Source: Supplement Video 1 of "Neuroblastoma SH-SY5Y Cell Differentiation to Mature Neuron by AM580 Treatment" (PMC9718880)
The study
The authors treat cultured SH-SY5Y cells with AM580, a selective agonist of the retinoic acid receptor alpha, and examine cell shape, gene expression, marker proteins and electrical activity.

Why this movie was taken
The authors filmed the same view of one culture before treatment (day 0) and after 1 µM AM580 (4 days). The file carries no label; from the file order and its shorter length it is most likely the recording before treatment, but this is not stated. The cells are unlabelled and seen in transmitted light (the paper's still pictures are phase contrast), in a single grey panel, on an inverted microscope with a stage incubator at 37 °C and 5% CO2. Playback is stated as 1800 times real speed. The frame interval and total duration are not given, and no clock or scale bar is visible in the frames supplied.

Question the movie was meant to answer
How do the cells and their processes behave over time in this culture, in shape, movement and number?

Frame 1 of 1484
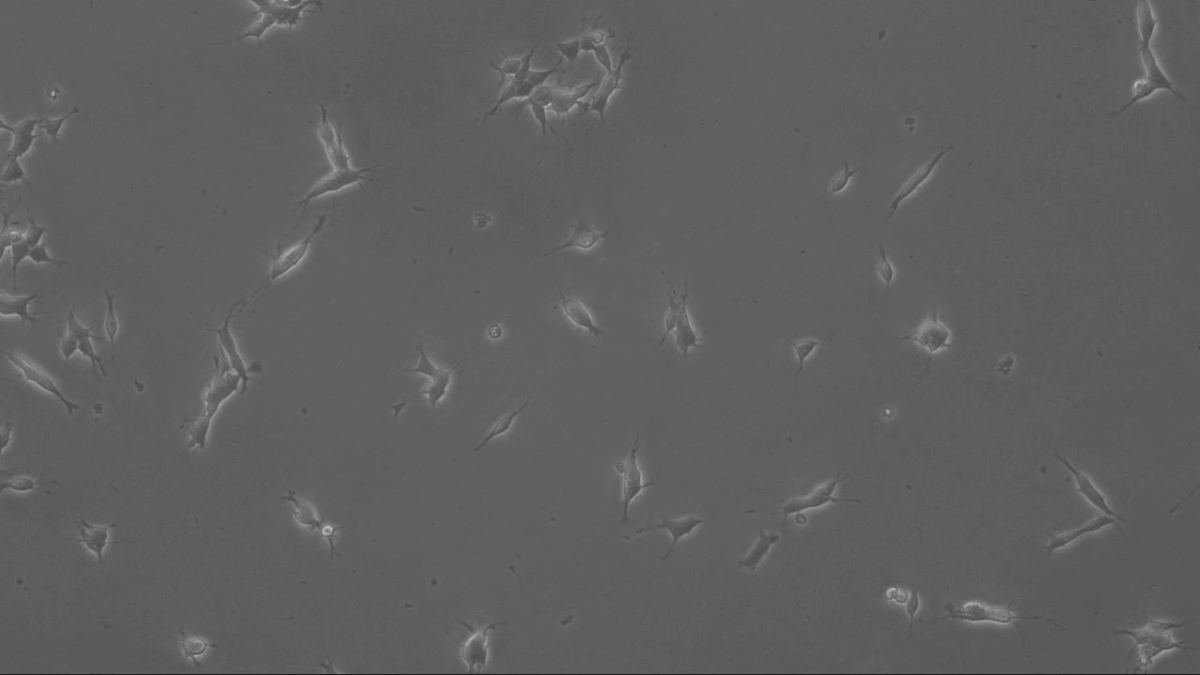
These are SH-SY5Y cells, a human neuroblastoma line derived from sympathoadrenal neural crest, still dividing but able to take on neuron-like features. Each cell grips the dish through adhesions. Actin polymerisation pushes out its leading tips, microtubules stiffen the processes behind them, and actomyosin pulls the body along, so the same machinery serves crawling and neurite growth. In other studies, retinoic acid receptor alpha, once bound by an agonist such as AM580, switches on genes that slow proliferation and favour lasting neurites. This recording is probably the untreated baseline, against which process length, motility and cell number can be judged.

At the start the culture is sparse, with most cells alone or in groups of two to several and plenty of free substrate. The cells are attached and polarised: many are spindles with a short, tapering process at each end, others are triangular or multipolar with fine spikes, probably filopodia or retraction fibres. Most processes are about a body length or less, and no neurite network links the groups, which fits a largely undifferentiated state. One spindle cell trails a thin strand toward a neighbouring chain, either a contact or a remnant of recent migration. A few small, round, bright cells could be dividing, loosely attached or dying; one frame cannot tell.

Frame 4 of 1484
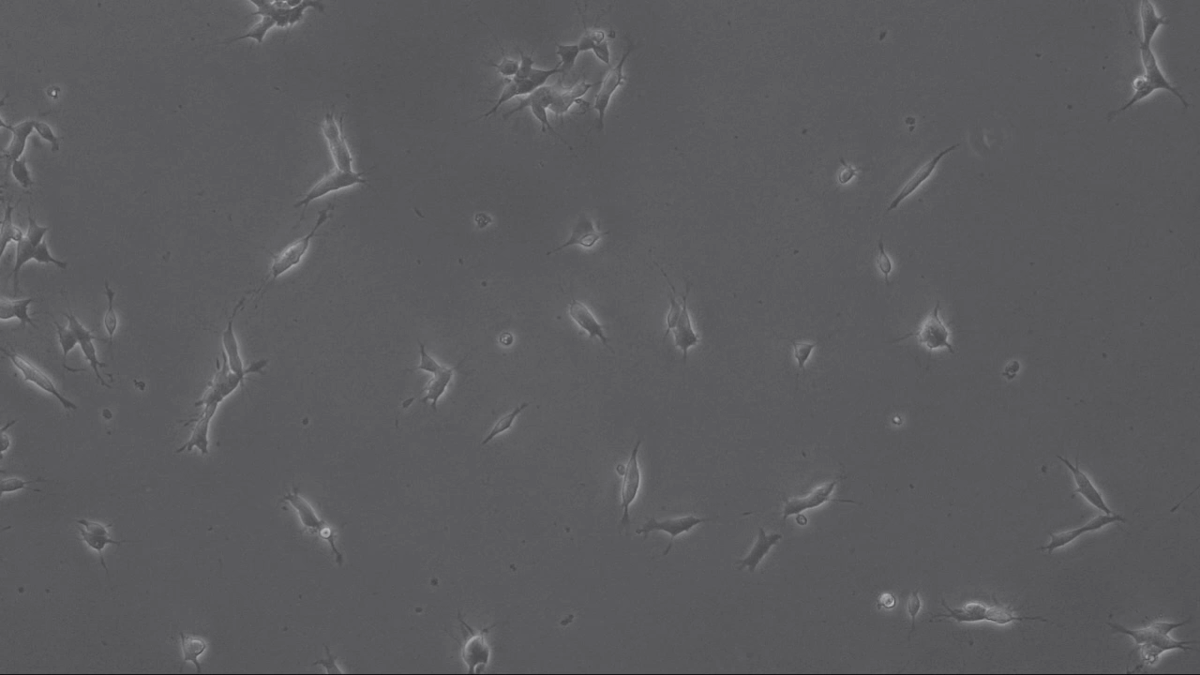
The cells are remodelling their processes faster than they are travelling. The small triangular cell mid-field has withdrawn its long, thin extensions into short points, and a nearby spindle has lost its side branch and become smoothly bipolar. The multipolar cell beside it has filled out toward one process whose tip barely moved, while its lower process thinned. This suggests that the tip adhesion holds while the cytoplasm flows toward it and a competing process is given up. Probably weak adhesions release and actomyosin draws the membrane back. Such reversible extensions are exploratory protrusions rather than stabilised neurites.

Another small teardrop cell has become more compact and rounded, with a few fine spikes, possibly through partial detachment or early mitotic rounding. Several of the small, round bodies noted earlier shifted the same way while spread cells kept their places, so those are probably loose cells or debris drifting in the medium. No division is visible.

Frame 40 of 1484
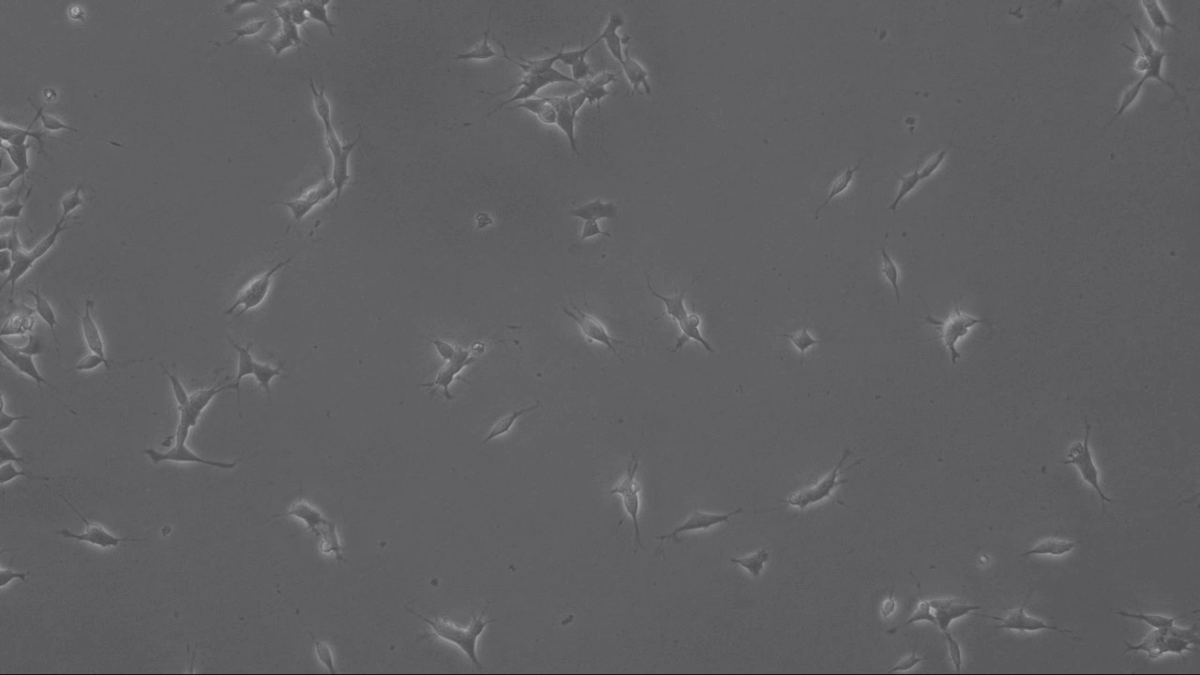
The cells are now travelling as well as reshaping, and they make and break contacts as they go. In the left-hand chain, the top cell pulls away from its partners and becomes multipolar, with only a fine tip still near them, while the thin strand toward the spindle above persists for a time and then is gone. The chain's lowest cell spreads two broad arms in opposite directions, apparently testing competing leading edges before one wins. The V-shaped pair at the right also separates, and a cell leaves the elongated group below it. Probably cell-cell adhesions are weak enough for traction on the substrate to break them.

One long spindle stretches and resolves into two cells that part, then meet again end to end. No rounding is visible beforehand, so two aligned cells sliding apart seems likelier than division. Another cell rounds up, then respreads into a single multipolar cell, so rounding here need not mean mitosis. The processes remain provisional and no neurite network has formed.

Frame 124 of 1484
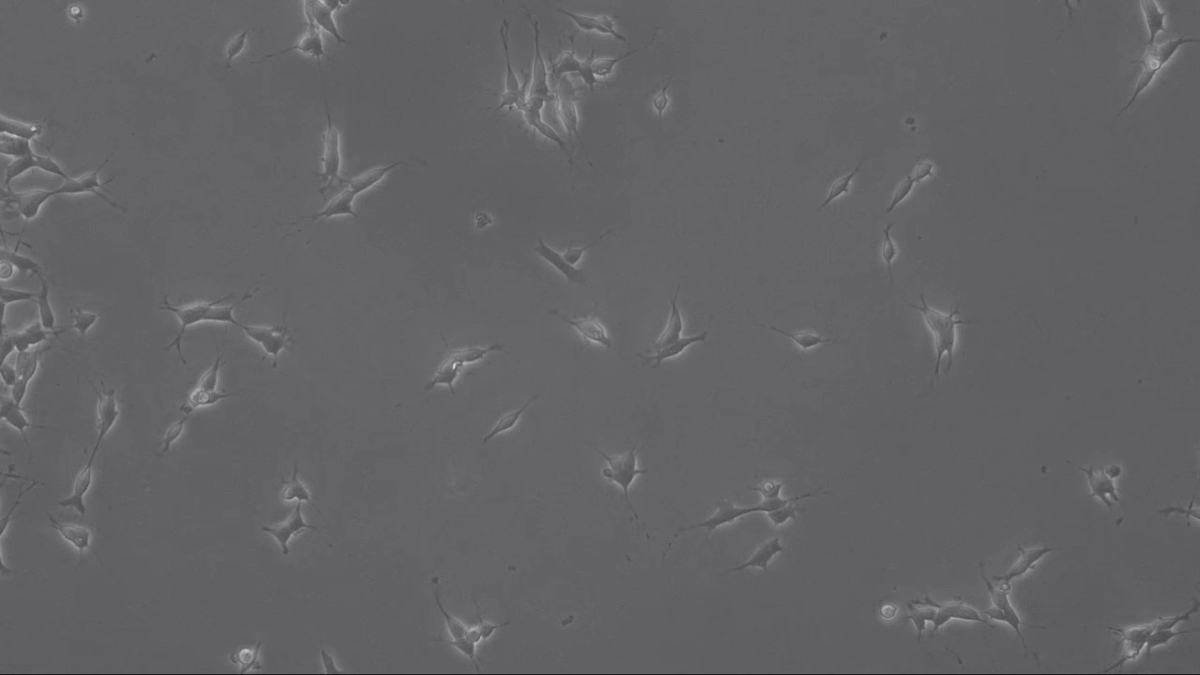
The cells keep exchanging partners, because traction still overcomes most of their contacts. The competition in the chain's lowest cell is settled: its body shifts toward the left arm while the right arm thins to a tail. It then frees itself and meets a neighbouring spindle end to end, and the two are now drawn apart but joined by a thin strand. The spindle above elongates, moves down onto the star-shaped cell and spreads. It leaves beaded threads that outlast its passage and then fade, so they are probably retraction fibres and membrane remnants rather than neurites.

Cells in the upper cluster fan out into longer, roughly parallel processes, and one small cell leaves. Motility is uneven, since one smooth bipolar cell at mid-field hardly moves. The right-hand spindle pair parts and rejoins again without rounding, supporting sliding over division.

Division probably does occur elsewhere. In the cell that detaches below the upper left chain, the body rounds up between two retained processes near frame 58, shows two lobes by 64, and then becomes a doubled, longer bundle. A lower-right cell also rounds brightly for a time, but crowding hides whether it divides. The contacts have not built a lasting network.

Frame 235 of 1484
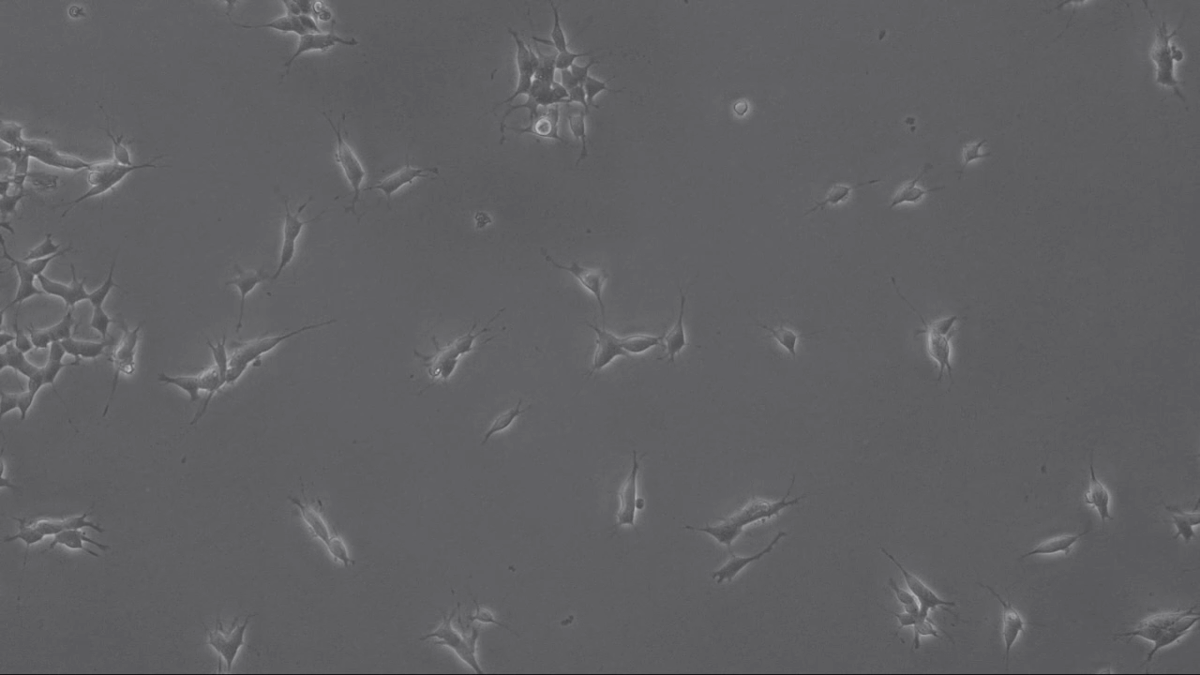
The cells increasingly hold together as small groups, but each group keeps rebuilding itself. Beside the left-hand colony, the arched cells and the pair below them merge into one cluster, which briefly touches a neighbour, tightens, stretches into a chain and compacts again with one long process. Traction is probably pulling against cell-cell adhesion, with neither winning for long. The upper cluster withdraws its parallel processes and becomes a compact aggregate, so that fanning was reversible outgrowth. Lower down, the triangular cell links end to end with its neighbours through a long process, then loses the link.

The left-hand colony opens into a mesh, its cells joined by short arms around bare substrate. This is the nearest thing yet to a network, but bodies and short processes form it rather than long neurites, and its persistence is untested.

The population is proliferating. A bright sphere below the colony, resting by a spread cell, pinches into two equal lobes near frame 184, and the daughters settle against that neighbour. Equal lobes from a smooth sphere are what mitotic rounding and cytokinesis produce. Another cell, at the base of the upper cluster, is now rounded in the same way. The right-hand multipolar cell rounds too, then respreads, perhaps as two apposed bodies, with no cleft resolved. The quiet bipolar cell still barely moves.

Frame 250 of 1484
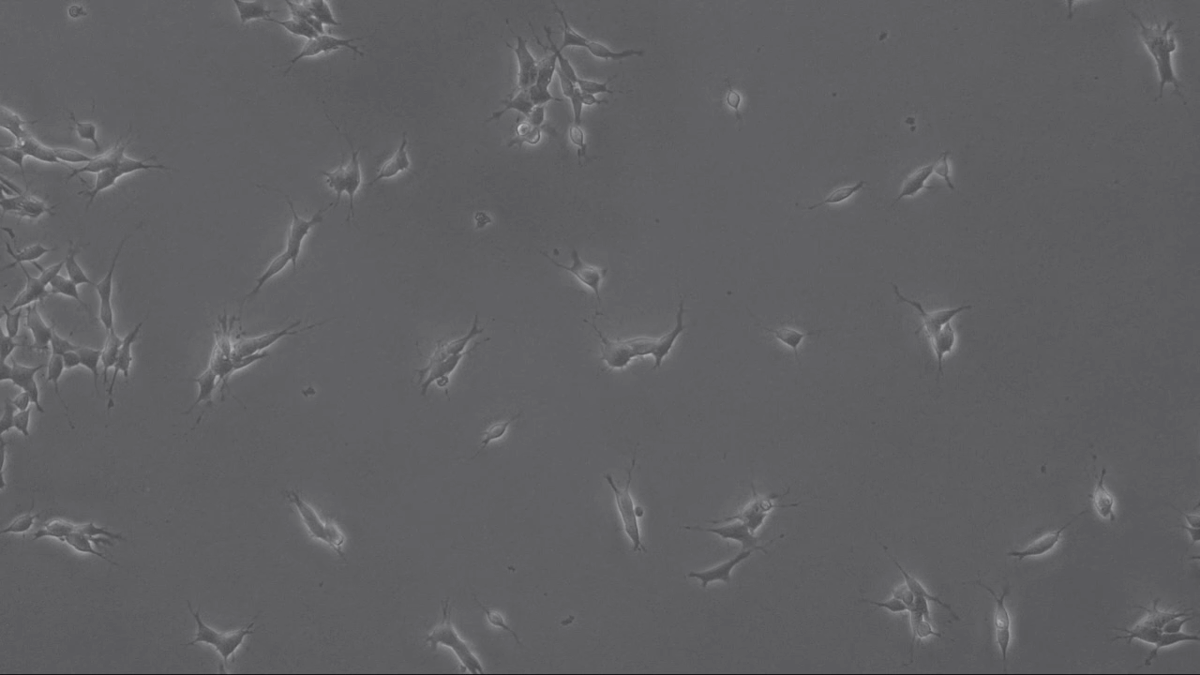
The left-hand colony is already losing its open mesh, which answers the question of persistence: its loops narrow and break up as short bridging arms are pulled in and bodies draw together, while one cell at the edge stretches into a long spindle. The bridges were probably temporary arms under tension, not stabilised neurites.

The neighbouring cluster gives up its left-pointing arm, swings its body downward and sprouts a fan of short processes from its upper side, so the leading edge is being re-chosen. Just above, a spindle and a small triangular cell join end to end early on and then straighten into one smooth chain, a contact holding for now.

At the base of the upper cluster, the rounded cell divides. It stays a smooth sphere to frame 244 and is cleft into two lobes by 247, as the contractile ring would do after mitotic rounding. The second bright body beside it is a different cell: a tapered one that is stretching out of the cluster.

Other cells still break away. A small cell leaves the arched band, rounds, then respreads. The right-hand multipolar cell now looks like two bodies, one extending a long arm, which strengthens the case for a pair without proving division there.

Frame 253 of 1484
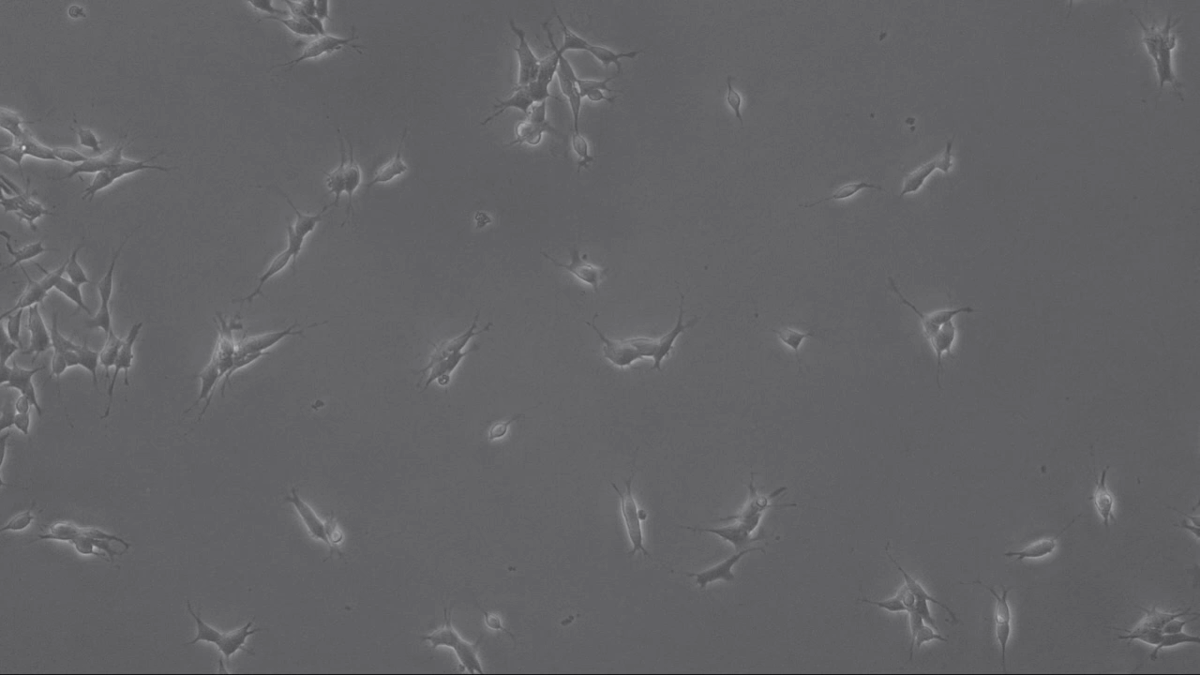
The cells mostly reshape where they stand over this short interval, so processes turn over faster than cells change place. The compact multipolar cell above the end-to-end chain swaps its single long, slanting process for two roughly parallel ones, and a cleft now runs between two lobes. It is probably two apposed cells becoming distinguishable. Its lobes keep their processes and show no prior rounding, so late division is less likely but not excluded. Its neighbour draws in a thick upper process to a thin remnant while the body shifts down behind it, as expected when contraction outpaces protrusion.

The fan of short processes on the cluster beside the left-hand colony has already thinned out, so it was mostly provisional. The chain stays joined, narrowing at its junction, and sends up a thin side branch.

Rounding goes both ways: a small mid-field teardrop cell becomes rounder, while the small isolated cell to the right of the upper cluster narrows to a spindle. Under that cluster, the two halves of the dividing cell are beginning to lose their bright, rounded outline, probably as the daughters readhere and flatten.

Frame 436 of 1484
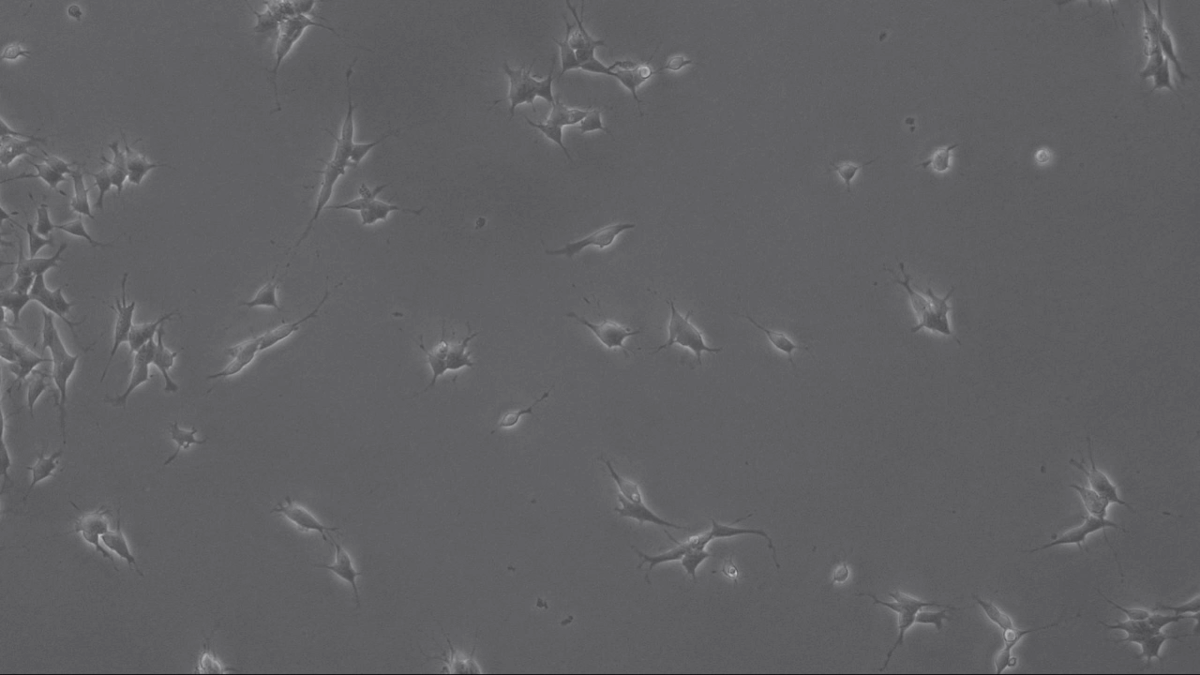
The left-hand groups exchange members by joining into chains and then tearing at their weakest contacts, and several cells divide meanwhile. The end-to-end chain takes in the compact two-lobed cell beside it, bunches up, then stretches again, leaving a long spindle and a multipolar neighbour. The cluster below collects more bodies until it bridges briefly to the colony edge. It then splits into a compact group near the colony and a slender pair, so the bridge did not last.

Within that cluster, a sphere riding on the right arm lengthens and pinches into two lobes near frame 325, and both flatten into the arm by about 334. Clefts of the same kind cross rounded cells in the lower-right corner (near 289), in the right-hand multipolar pair (near 349) and on the colony's upper edge (near 373). The cluster's members therefore increase by division as well as by joining.

Rounding does not always end that way. The isolated spindle pair at the right separates; one cell rounds brightly and respreads as a single cell, while the other rounds later and has stayed round for about 40 frames without a cleft, so it may only be weakly attached. The central U-shaped pair also parts but remains close by, while the upper cluster breaks into smaller groups. Long processes are still mostly traction-drawn and short-lived.

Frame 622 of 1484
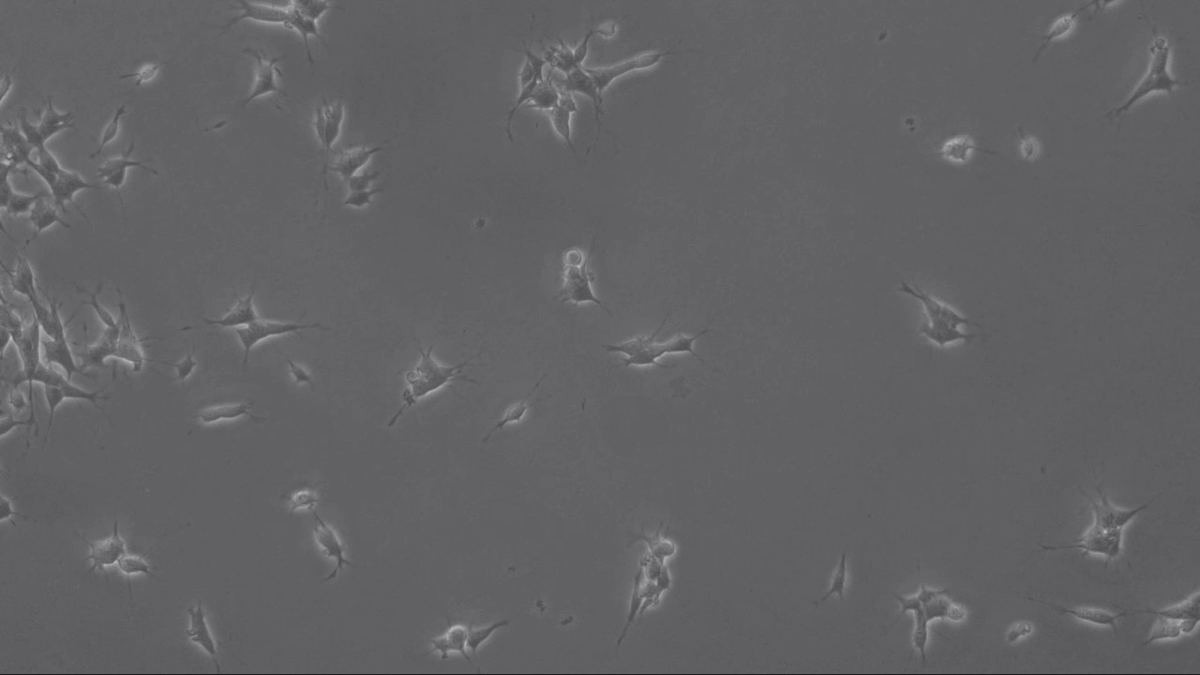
The cells pass through another round of gathering and tearing, now in several groups at once. The slender pair at the left spreads, and intervening cells reconnect it with the colony-side group as a chain. The chain then fails, leaving the group drawn back, the pair splayed and small single cells between them. Contraction at both ends probably overloaded the thinnest contacts, so this second bridge was no more durable than the first.

The upper cluster's fragments reunite into a compact aggregate with one long process, and the two lower central groups merge and tighten. In mid-field, a small spindle moves over to a multipolar cell and they join. Reversible adhesion, rather than steady dispersal, fits this cycling.

Two divisions are plain because they happen away from crowds. A sphere on the slender pair comes free, pinches into two equal lobes near frame 532, and its daughters darken and respread beside the neighbouring cells. Above mid-field, a spindle draws in its process, rounds and becomes two touching spheres by about 598. The former sphere had been round for nearly 30 frames first. The isolated rounded cell at the right, by contrast, flattens and becomes compact again without a cleft, so my "weakly attached" reading holds better there. No lasting neurite network has formed.

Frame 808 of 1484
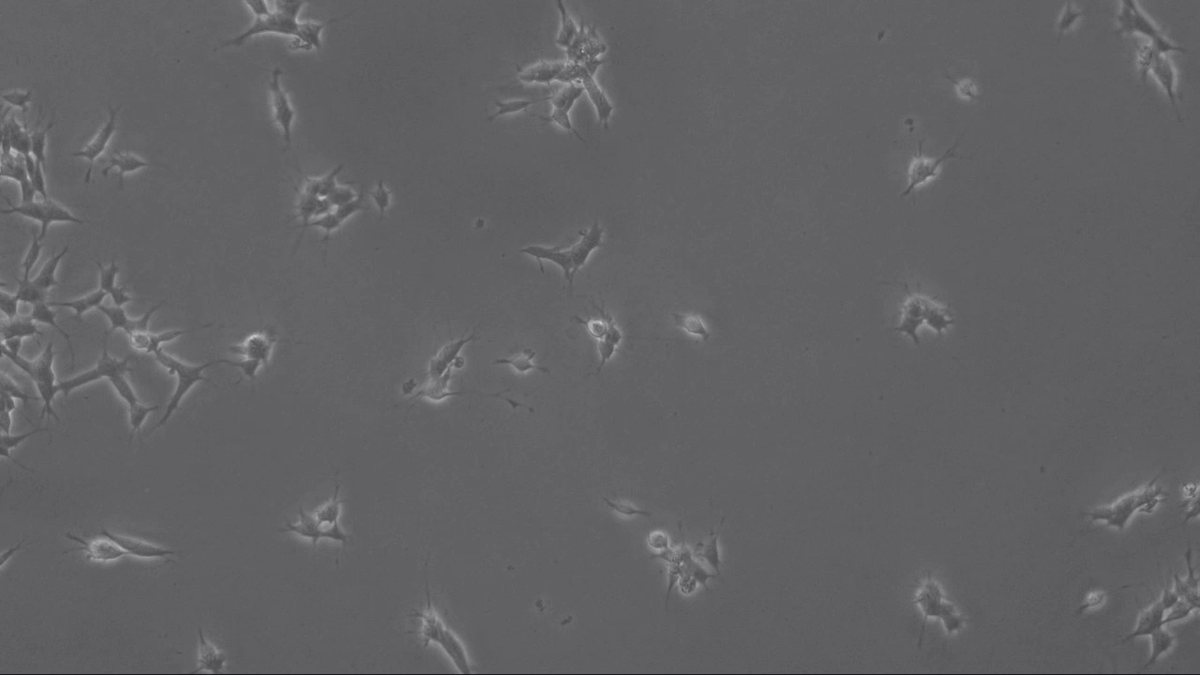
The left-hand colony opens into a mesh again, so the mesh is a recurring state of a group under tension, not a one-off. Its outer group links to the splayed pair early on and loses that link. It is then drawn back into the colony, whose edge cells later push outward as chains joined by short arms around bare substrate. The splayed pair, briefly strung to the cluster above by one stretched spindle, pulls free and compacts, and that cluster tightens into a rosette. Probably traction opens the groups while adhesion and contraction close them.

Division continues inside these groups. A sphere under the upper cluster elongates and separates into two round lobes between frames 730 and 736, which then flatten into the cluster. A rounded cell at the colony's edge becomes two-lobed near 739, and one at the lower right near 700, so these probably divide too.

Single cells show that rounding alone is not mitosis. The isolated cell at the right, which had rounded, migrates and respreads as one spindle. A mid-field cell rounds for some 50 frames, longer than the dividing cells, and respreads small and single. Long processes remain transient; no lasting neurite network has formed.

